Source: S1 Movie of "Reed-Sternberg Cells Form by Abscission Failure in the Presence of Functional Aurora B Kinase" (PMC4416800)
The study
Cell lines from classical Hodgkin lymphoma contain small mononucleated cells alongside large mononucleated (Hodgkin) and multinucleated (Reed-Sternberg) cells. The authors use live imaging, size fractionation and immunofluorescence to ask where the large cells come from.

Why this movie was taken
It is one of a set of long recordings of small mononucleated cells of the human KMH2 line, followed from mitosis onwards to record the fate of each cell. The cells are untreated and unlabelled. Single panel, differential interference contrast (DIC, grey), 63x oil objective; there is no fluorescent marker, so only shape and texture are seen. The printed clock is hours:minutes:seconds, with zero set at anaphase, and runs from -00:10:00 to 35:55:00. The methods give 2.5 or 0.5 min between images; the file's frame count suggests about 5 min between distinct images, with frames repeated. No scale bar is visible in the frames supplied.

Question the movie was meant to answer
What happens to a small mononucleated cell during and after mitosis, and what is its outcome by the end of the recording?

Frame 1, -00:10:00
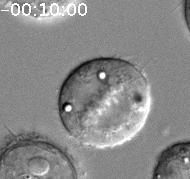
The central KMH2 cell, a Hodgkin lymphoma cell of the small mononucleated type, is in metaphase, ten minutes before its chromosomes separate. It has rounded up, no nuclear outline remains, and its condensed chromosomes form a ragged plate across the cell's middle. The smoother cytoplasm on either side of the plate is probably the spindle, which tends to exclude larger organelles, while granular material lies toward the periphery. The highly refractile round inclusions are probably lipid droplets, though DIC cannot identify them. The neighbour below is in interphase, with short surface projections and a smooth round body inside that is probably one of the large nucleoli typical of these cells.

In a normal division, microtubules attached to sister kinetochores hold the chromosomes under tension until the spindle checkpoint is satisfied. Cohesin is then cut, the sisters move to opposite poles, and an actomyosin ring pinches the cell between them. A thin midbody bridge links the daughters until ESCRT-driven abscission cuts it.

Hodgkin and Reed-Sternberg cells could arise through failure at any of these steps, through fusion of cells, or through growth and DNA replication without division. Following this cell for almost 36 hours tests which path it takes. The plate looks well aligned, with no obviously stray chromosomes, so nothing yet predicts an abnormal outcome.

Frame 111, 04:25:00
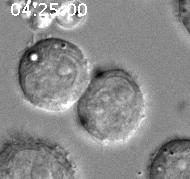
The cell segregates its chromosomes and pinches in two within about ten minutes. At 00:00 the plate has split into two sets moving apart, at 00:05 a furrow constricts between them, and by 00:10 a deep cleft separates two daughters of similar size, lying along the axis perpendicular to the former plate, as expected if the spindle positioned the furrow. At 00:05 one pole throws out large rounded blebs while the furrow contracts. In other dividing cells such polar blebs are thought to vent pressure raised by cortical actomyosin, and that probably applies here.

The nuclear envelope is re-forming: one daughter already shows a nuclear outline at 35 minutes, and by 04:25 each has one large nucleus with smooth bodies inside, probably nucleoli restarting ribosomal RNA synthesis. The daughter that had blebbed during furrowing blebs again at 00:45 and 03:25 and is round five minutes later each time, so its cortex stays prone to brief contractions after division.

What is not settled is abscission. The daughters stay pressed together for the whole interval, although KMH2 cells grow in suspension and could drift apart. This could be simple adhesion, or a persisting midbody bridge too thin or out of focus to see here. If a bridge remains, their cytoplasm could still be continuous and the furrow could reverse, so early furrow failure is excluded but late cytokinesis failure is not.

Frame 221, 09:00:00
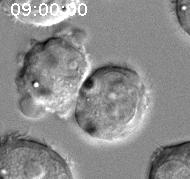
One daughter goes through repeated short bouts of blebbing while its sister stays smooth and round. Its edge becomes uneven from 06:40, it is covered in blebs at 07:05 and round again at 07:10; it blebs at 08:10 and is smooth at 08:15; and at 09:00 its edge is scalloped once more, with clear, rounded bulges of several sizes. It is the same daughter that blebbed during and soon after division.

Blebs form where cortical actomyosin contraction drives cytoplasm outward and the membrane detaches from its cortex (PMC3989058). Apoptosis also causes blebbing, because in other cells caspase-3 cleaves ROCK1 and leaves contractility switched on, but that would be sustained. Recovery between bouts, an intact nuclear outline and no lasting shrinkage make reversible pulses of contractility the better explanation, although the outcome of the 09:00 bout is still open.

Both daughters are only slightly wider than in their first four hours, by about 3%. The sister keeps a nuclear outline and fine surface projections. The furrow has not reversed. One-sided blebbing is compatible with separate cytoplasms, but it does not prove abscission, since blebbing can also be local and the daughters still touch.

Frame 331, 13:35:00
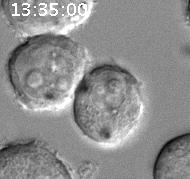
The blebbing daughter recovers within five minutes, so its blebbing is a reversible contraction and not death. It is round at 09:05, with a sharp nuclear border and a large nucleolus, blebs as strongly at 09:55 and 11:30, and is round again by 10:00 and 11:35. The bouts in this stretch are therefore brief and roughly 55 to 95 minutes apart, too brief for sparse sampling to catch reliably. Blebs are thought to retract because a cortex re-forms beneath the membrane and pulls it back (PMC4632591), which fits this speed.

Both daughters are in interphase and slowly growing: they are on average about 7% and 10% wider in section than in their first four hours. The large nucleolus of the blebbing daughter changes position over hours, so either its nucleus rotates or the whole cell rolls.

The sisters still touch and the furrow has not reopened. The blebbing daughter also comes against another cell above it, already close at 09:05 and clearly pressed against it later, showing that close contact need not reflect a shared division. That makes simple adhesion or crowding more plausible, but a hidden midbody bridge cannot be excluded.

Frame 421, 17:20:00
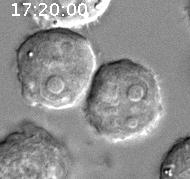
Blebbing is now shared by both daughters, and both recover every time. At 13:55 the upper daughter and, for the first time, her sister bleb together. The sister then blebs at 14:25 and at 15:40 throws out the largest lobes so far, the upper daughter blebs at 15:15 and 16:00, and at 16:45 both do so at once. Each bout has faded within about five to ten minutes, with the nucleus intact and no lasting shrinkage. Two cells in contact contracting together could share a mechanical or chemical trigger, but most bouts involve only one of them, so coincidence is also possible.

Both daughters remain in interphase, each apparently with one nucleus that changes shape rather than number. The upper daughter's nucleus has a deep notch at 14:10 and is a smoother, elongated body by 16:40, with a large nucleolus toward one end and a smaller one toward the other. The sister's nucleus also looks folded at 14:50. A single focal plane through such a nucleus could mimic two nuclei, so lobing alone is not evidence of multinucleation.

The prominent nucleoli suggest active ribosome production, in keeping with slow growth: both cells are now about 8 to 10% wider than in their first four hours. The furrow has not reopened, and the sisters remain in contact, leaving abscission unresolved.

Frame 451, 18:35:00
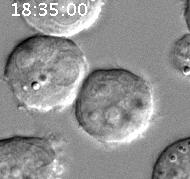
Both daughters are still in interphase and remodelling their interiors, with no sign of mitosis or of furrow reopening. Cortical contractions continue in turn: the upper daughter's outline is uneven at 17:30, she blebs on her free side at 17:40 and is round by 17:45, and at 17:50 to 17:55 her sister blebs on the side away from her and is round again by 18:00. Neither shrinks lastingly.

The upper daughter's refractile inclusions, probably lipid droplets, lie near the cell edge on opposite sides at 18:10, but by 18:35 several cluster beside what looks like a cleft between two nuclear lobes. In other cells, dynein carries droplets along microtubules toward the centrosome, which often sits in a nuclear indentation, so this could be such transport. Rotation of the cell or droplets crossing the focal plane could give the same picture, and their apparent growth need not mean lipid accumulation.

The sister's large nucleolus shifts and an oblique groove appears across the cell, consistent with a folded, turning nucleus. Neither daughter is demonstrably binucleate, and the slow growth of both continues. They remain in contact, so abscission is still untested.

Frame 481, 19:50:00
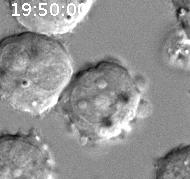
The daughters go on blebbing in turn, each recovering within minutes. The upper daughter blebs across much of her surface at 19:00 to 19:05 but is rounded again by 19:10, without shrinkage. The sister is smooth at 19:40 and bears rounded bulges at 19:50 around an intact nucleus with several nucleoli. The cell above them was also lumpy at 18:50, so the behaviour belongs to these cells in general rather than to one doomed daughter. These bouts could reflect bursts of RhoA-driven myosin activity, perhaps as cells detach or shift position, but the trigger is not visible.

During her bout, the upper daughter pulls partly away from the cell above yet stays joined by fine strands, probably membrane tethers at adhesion sites. The sisters' contact also narrows by 19:50, but persists.

At 18:50 the upper daughter shows two separate-looking nuclear profiles, the strongest hint so far of two nuclei. They are not clearly resolved afterwards, so a deeply lobed nucleus cut by the focal plane remains possible.

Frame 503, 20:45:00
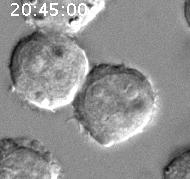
The upper daughter most likely carries one deeply lobed nucleus rather than two. At 20:20 it shows two sharply outlined profiles side by side, the clearest such view so far, with a large nucleolus in one. By 20:35 a single oblique border appears to run beneath both, and at 20:45 the division between them is indistinct. This favours lobes joined by a bridge that moves in and out of the focal plane as the nucleus turns, although two overlapping nuclei could give the same picture. Since each daughter seemed to begin with one nucleus and has not divided again, true binucleation would need another explanation.

The sister's blebs have gone by 19:55, and it keeps its size and an intact nucleus, so its bout was again reversible. The upper daughter blebs in turn at 20:15 and is round by 20:20, which is when the two nuclear profiles are sharpest; her contraction may have reoriented the nucleus. By 20:45 the sister's far end is drawn to a blunt point, probably local cortical tension or attachment. The sisters still touch, with no visible reopening of the furrow, and abscission stays untested.

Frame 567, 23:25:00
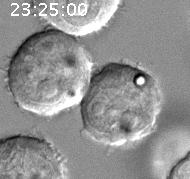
Both daughters stay in interphase, and the upper one again looks more like a cell with a single folded nucleus. A border sets off one nuclear lobe at 21:10 and 21:40, but by 22:05 and 22:30 one broad outline nearly fills the cell. A lobed nucleus turning through the focal plane would explain this, though overlapping nuclei are not excluded. The sister's nucleus is indented at 21:10 and later shows several rounded bodies, probably nucleoli.

The inclusions, probably lipid droplets, seem to move in and out of focus rather than form and vanish. The sister's dark spot near the cell edge from 22:05 to 23:00 gives way to a sharp droplet close by at 23:25, so some dark bodies I called nucleoli may have been defocused droplets.

Cortical activity remains reversible: the sister blebs at 21:05 and is smooth by 21:10, blebs over most of her free surface at 23:05 and is smooth by 23:10, and the neighbour below blebs strongly at 23:00 but is smoother soon afterwards. Both daughters have grown, each now about 15% wider in section than in the first four hours, roughly half as much volume again if they are spheres. They still touch without furrow reopening.

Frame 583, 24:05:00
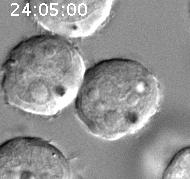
Both daughters are still in interphase, and the sister now reads most simply as a cell with one large nucleus. At 23:30 a single smooth nuclear border encloses most of its interior and leaves the bright droplet outside in the cytoplasm. By 24:00 to 24:05 three rounded bodies, probably nucleoli, are visible, with a short groove beside one that may be a fold in the envelope. The upper daughter keeps one prominent nucleolus in what appears to be a single broad nucleus.

The dark bodies now look more like defocused droplets: the upper daughter's alternates between a dark smudge and a sharp droplet, and the sister's separates from the nucleolus it had overlapped. Earlier nucleolar identifications based on darkness alone are therefore unreliable.

The sister forms small blebs at 24:00, away from its sibling, that are gone by 24:05, a speed that fits actomyosin retraction. Neither daughter clearly grows, and their contact persists without furrow reopening.

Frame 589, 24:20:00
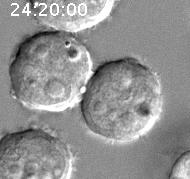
The upper daughter's contents are circulating around a nucleus that turns much less. Between 24:05 and 24:20 its large dark inclusion, probably a lipid droplet, travels along the cell edge from beside the prominent nucleolus to near the cell above, while that nucleolus shifts only slightly, in the same sense. Rolling of the whole cell may explain part of this, but the unequal movement suggests that the droplet also moves independently, by motor transport or cytoplasmic flow.

Smaller droplets come into view at the edge, including a bright one beside the sister at 24:20. It resembles the cell's other inclusions, so it should not be taken for a midbody.

The sister's bright droplet blurs by 24:15 as nearby nucleoli also lose definition, which fits a focus shift better than droplet loss. Its smooth nuclear border on the side facing its sibling still supports one large nucleus. Both daughters remain in interphase and in contact, with only brief unevenness of the surface and no furrow reopening.

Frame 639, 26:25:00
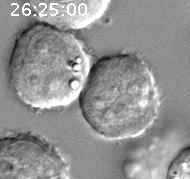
The upper daughter now reads most clearly as mononucleated: by 25:40 one smooth nuclear border curves along the side facing its sister and appears to enclose both main nucleoli, and much of it is still traceable at 26:05. This weakens the hint of two nuclei at 18:50 and 20:20, although a fold outside the focal plane remains possible.

Its droplets (probably lipid) keep moving around the nucleus. Dark, defocused ones overlie the nuclear region at 25:20, and by 26:25 at least three sharp ones lie together in the cytoplasm on the sister-facing side. Transport toward a centrosome there could gather them, but cell rolling or a focus shift would look similar. The bright body between the sisters at 24:20 has left that spot by 24:40, further evidence against a midbody.

The cells contract in turn: the upper daughter blebs at 25:20 and is smooth by 25:25, the sister blebs at 25:40 to 25:45 and is smooth by 25:50, and the upper daughter blebs again at 25:55 to 26:00 and is smooth by 26:05. The alternation could mean that one cell's contraction prods the other through their contact, though three bouts cannot show that. Both keep growing and are now about 15 to 20% wider than in their first four hours. Neither enters mitosis, and their contact persists, leaving abscission unresolved.

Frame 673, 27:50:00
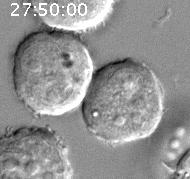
The upper daughter's nucleus again looks lobed, so my 25:40 reading of one smooth nucleus was too firm. At 26:40 a groove crosses between a smaller nucleolus and a large round one, and at 27:35 a curved border sets off a lobe around one nucleolus. By 27:50 the division is indistinct. A folded nucleus turning through focus still explains this most simply, but two overlapping nuclei remain possible.

Her droplets (probably lipid) keep rearranging within minutes, yet mostly stay in the cytoplasm on the side toward her sister and the cell above. At 27:35 they lie beside the lobe border. That lasting bias suggests tethering or transport near a nuclear indentation, perhaps around the centrosome, which is not visible.

She blebs at 26:35 to 26:40 and again, over much of her surface, at 27:30, and is smooth five minutes after each. The sister stays rounded, apart from slight unevenness. Both daughters are now about a fifth wider in section than in their first four hours, which for spheres means roughly 60 to 80% more volume, enough growth to make a return to mitosis plausible. Neither shows mitosis almost 28 hours after anaphase, and they still touch without furrow reopening.

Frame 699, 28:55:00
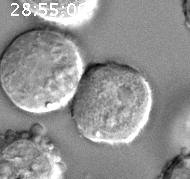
The upper daughter appears to be entering mitosis, the first sign of it since the division. At 28:45 she still shows a curved border around one nuclear region with a small nucleolus, and a second rounded region beyond it, as expected for a lobed nucleus or two overlapping ones. Five minutes later, at 28:50, neither is traceable and her interior is evenly granular; at 28:55 her outline is round and smooth, and coarse material lies mainly on the side toward her sister. In mitosis, cortical tension rounds the cell while nucleoli disassemble and the envelope breaks down. Rolling or a focus change could also hide the nucleus, and no chromosome plate is clear, so these two images make mitosis probable rather than certain.

Her droplets (probably lipid) kept their sister-facing position until 28:45, but that cluster is gone at 28:50 and one droplet lies at the free edge at 28:55. Its loss in the same five minutes as the nuclear border suggests that the interphase array anchoring the droplets came apart, or that the cell turned.

The sister becomes angular from about 28:00 and has largely rounded by 28:55, without clear mitosis. The cell above blebs at 28:10 and is smooth by 28:15. The sisters still touch, so abscission remains unresolved.

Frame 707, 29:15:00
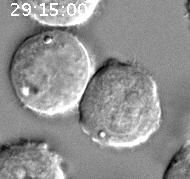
The upper daughter now looks more convincingly as if she is in early mitosis, about 29 hours after her birth. From 28:55 to 29:15 she stays round and smooth-edged, without a traceable nuclear border or definite nucleolus, so the change is no longer a single-frame impression. By 29:15 the sister shows a curved nuclear border in the same view, which makes poor focus a weaker explanation. Envelope breakdown and nucleolar disassembly would explain the loss, and the smooth central region with granules toward the edge could reflect a forming spindle that excludes organelles. No chromosome plate is clear, so prometaphase is probable but not proven.

Her droplets (probably lipid) no longer cluster toward the sister; they appear at several sites near the periphery, consistent with loss of their interphase anchoring or with rolling.

The sister remains in interphase with a shifting, uneven edge, so the two cycles may be diverging. They still touch, leaving abscission unresolved.

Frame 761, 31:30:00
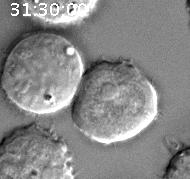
The upper daughter is in mitosis and held there: she has stayed round and smooth-edged since 28:55, with no traceable nuclear envelope or nucleolus, and winding, cord-like structures cross her interior at 29:25 and 29:50. These are most likely condensed chromosomes; KMH2 cells in mitosis in a companion recording have the same cords, smooth edge and scattered droplets. Yet by 31:30 there is no anaphase or furrow.

More than two and a half hours is long for an unperturbed mitosis in most human lines, where it usually takes about an hour, but long mitoses recur in these recordings: in others, KMH2 cells stay mitotic for about two hours or, before dying, for about eight. Unattached kinetochores could be keeping the spindle checkpoint active, which blocks cohesin cleavage. Stress from prolonged imaging is another possible cause. No settled metaphase plate is resolved: coarse material lines a smooth central region at 31:10, and short bar-like structures lie toward one side at 31:30, as expected of chromosomes around a spindle.

Her droplets (probably lipid) change position from image to image, consistent with lost interphase anchoring or rolling of the cell.

The sister remains in interphase: her nucleus looks indented at 30:45 and shows a large round nucleolus within a smooth border at 31:30. In cells fused experimentally, a mitotic partner drives the interphase chromatin to condense prematurely (PMC8242027). An intact interphase nucleus beside a mitotic sister therefore argues strongly that the two no longer share cytoplasm, although they still touch.

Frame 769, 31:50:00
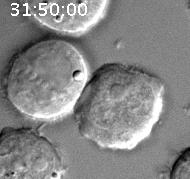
The upper daughter still appears to be in mitosis, now almost three hours after she first rounded, and has not started anaphase. She stays smooth-edged, with no nucleolus, and neither pole separation nor a furrow is visible. Her interior is becoming more clearly divided: by 31:40 bar-like structures and oblique streaks lie mostly on the side away from her sister, and by 31:50 short bars border a smooth, rounded zone facing her. That zone could be spindle, which excludes organelles, with condensed chromosomes along one side. Incomplete attachment or alignment would keep the checkpoint active. A nucleus re-forming without division could also look smooth, but the absence of a nucleolus or continuous envelope makes that less likely for now.

The sister remains in interphase, with a round nucleolus, while her edge grows angular and scalloped by 31:50, probably another burst of cortical contractility. The two cells still touch, so abscission stays unresolved.

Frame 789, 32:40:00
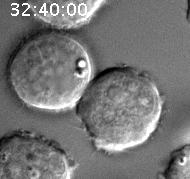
The upper daughter still appears arrested in mitosis, about 3 h 45 min after she was first seen rounded, with no anaphase or furrow. She stays circular and smooth-edged, without a traceable nuclear envelope or nucleolus. The bars, probably condensed chromosomes, keep changing their layout: the texture is diffuse by 32:00, curved bars reappear around 32:20, and only thin streaks remain near the cell above at 32:40. They have not settled into a visible plate, which would keep the checkpoint active, but rotation through focus could also explain the changes. She is about 5% narrower in section than at her widest before mitosis, while her sister has kept her size.

A second droplet (probably lipid) comes into view at 32:00, and by 32:30 two lie together at her sister-facing edge, probably through cytoplasmic movement or rolling.

The sister is plainly in interphase, with a round nucleolus and a curved nuclear border at 32:00 to 32:10; her angular edge has mostly rounded by 32:40. The two cells still touch.

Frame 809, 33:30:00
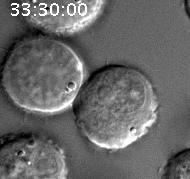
The upper daughter still appears held in mitosis, about 4 h 35 min after she was first seen rounded, with no anaphase, furrow or re-forming nucleus. Coarse material again lies on the side away from her sister at 32:50, and by 33:20 winding bands there flank a smooth, sister-facing zone, the same polarity as at 31:50. The bands are probably condensed chromosomes beside a spindle-rich region, but by 33:30 they are diffuse again, probably through rotation or focus, and no aligned plate is visible. Unattached kinetochores would explain the delay. Her droplets (probably lipid) separate and regroup within minutes, so her cytoplasm remains mobile.

The sister remains in interphase: a curved nuclear border is sharp at 33:20 around one large nuclear region, with a round nucleolus and a droplet outside it. She is angular at 32:50 and rounder afterwards, another reversible contraction. The two still touch.

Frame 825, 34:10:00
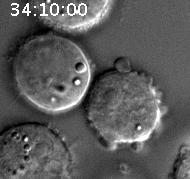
The sister has started another burst of cortical contractility, sudden and stronger than her recent bouts. She keeps a nuclear border until 33:50, with a trace near the free edge at 34:00, when her surface is still mostly smooth. By 34:10 rounded blebs surround her, one bulging on a narrow base. Her cell body looks smaller in section, perhaps because cytoplasm has moved into the blebs, and no nuclear border is traceable. Earlier bouts reversed, so another recovery is likely, but early apoptosis or mitotic entry cannot be excluded from one frame.

The upper daughter still appears arrested in mitosis, about 5 h 15 min after she was first seen rounded, with no anaphase, furrow or re-forming nucleus. Her coarse texture fades by 34:10 without a plate appearing, so the proposed chromosome bands remain unconfirmed. Her droplets (probably lipid) spread from a close pair into an arc of about four beneath the sister-facing edge, through cytoplasmic movement, rolling or entry into focus. Contact between the sisters looks narrower, and whether they remain connected is unclear.

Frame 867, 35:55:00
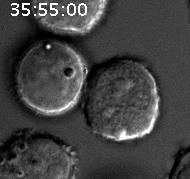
The recording ends with two separate daughters: neither has visibly divided again, fused with its sister or become a giant cell, though binucleation was never fully excluded. The upper daughter entered mitosis but has not completed it. Seven hours after she was first seen rounded she shows no plate or furrow, the cord-like structures seen earlier can no longer be made out, and her interior is increasingly featureless, with only a faint curved line at 35:20. She has also shrunk: her diameter, about 84% of what it was before mitosis by 35:20 to 35:55, is back to its value in the first hours after birth, while her sister has lost only a few per cent. Shrinkage without division points to a cell in trouble. Prolonged mitosis, slippage back to interphase and slow death all remain possible, but no nucleus is seen to re-form, and the violent blebbing and collapse shown by a KMH2 cell dying in mitosis in a companion recording do not occur here.

The sister's strong blebbing was reversible. She is smooth by 34:20, shows a nuclear border and round nucleolus at 34:45, blebs again at 34:55 to 35:00, and is largely smooth by 35:05. Recurrent cortical contractility in a living interphase cell explains this better than apoptosis.

A tiny ring-like body sits on the upper daughter's surface beside the contact from 35:15, perhaps a membrane fragment or midbody remnant; it is not seen to bridge the two cells. Seven hours with one sister in apparent mitosis or failing and the other in interphase is stronger evidence that abscission was completed, though no image shows the cut.

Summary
A small KMH2 cell divides, and its two daughters then follow different courses. At -00:10 the mother's chromosomes form a well-aligned metaphase plate; they separate at 00:00, a furrow constricts at 00:05 while one pole blebs, and by 00:10 a deep cleft separates two similar daughters. By 04:25 each has a nucleus. Both spend many hours in interphase with folded, turning nuclei, prominent nucleoli and mobile inclusions, probably lipid droplets. Both grow: by 24 to 28 hours each is about 15 to 20% wider in section than in its first four hours. Both also bleb in bouts that have faded within five to ten minutes, the upper daughter from the division itself until 27:30 and her sister from 13:55 to 35:00. They recover each time, which fits pulses of cortical actomyosin contractility rather than apoptosis.

At 28:50 the upper daughter's nuclear border and nucleoli disappear. She becomes smoothly round, and cord-like structures, probably condensed chromosomes, cross her interior at 29:25 and 29:50. No plate, anaphase or furrow follows in seven hours, so she appears to be arrested in mitosis. From about 32 hours she shrinks, and by 35:55 she is back to her early width, smooth and nearly featureless. Failing mitosis is the best reading; slow death or slippage may be under way. The sister stays in interphase, blebbing strongly at 34:10 and recovering. The two remain in contact, but the furrow never visibly reopens.

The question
The movie answers this in large part. The small cell completes chromosome segregation and furrowing (00:00 to 00:10) and gives two cell bodies, each narrower than the mother throughout. No daughter fusion, furrow regression or giant-cell formation is seen. The two reach different cell-cycle states: the upper daughter enters mitosis at 28:50 beside a sister whose interphase nucleus stays intact. In experimentally fused cells a mitotic partner condenses interphase chromatin (PMC8242027), so this argues strongly that the cytoplasms are separate and abscission was completed, although no image shows the bridge being cut. The sister ends as an apparently mononucleated interphase cell that has not divided again in almost 36 hours. The upper daughter's final outcome is uncertain: continuing arrest, death and slippage all remain possible (31:30, 35:55). Lobed profiles at 18:50 and 20:20 leave binucleation unexcluded. One lineage cannot show where large cells come from.

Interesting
1. Blebbing is recurrent and reversible in both daughters and their neighbours (00:45, 09:00, 13:55, 15:40, 16:45, 23:05, 34:10), and sometimes both daughters bleb together (13:55, 16:45). It may reflect RhoA-driven contractility, perhaps linked to contact or motility. Reversibility is certain; the mechanism is a guess. ROCK inhibition, with live actin and caspase-3 reporters, would test it.

2. The upper daughter stays in apparent mitosis for hours and shrinks by about 15% in diameter from about 32 hours onward, while her sister keeps her size (28:50 to 35:55). Sisters diverging this way could mean that one inherited or acquired damage, and the stress of long imaging could contribute. I am confident of the rounding and shrinkage, fairly confident of mitosis, and not of the cause. Fluorescent histone, a spindle marker and a membrane-permeability dye would separate arrest, slippage and death.

3. Her droplets keep to one side in late interphase, often beside a nuclear cleft (18:35, 26:25 to 28:45), then scatter within the same five minutes as the nuclear border disappears. This could mean anchoring near a centrosome, though rolling could mimic it. My confidence is low to moderate. A neutral-lipid dye with a centrosome marker, with and without dynein inhibition, would test it.

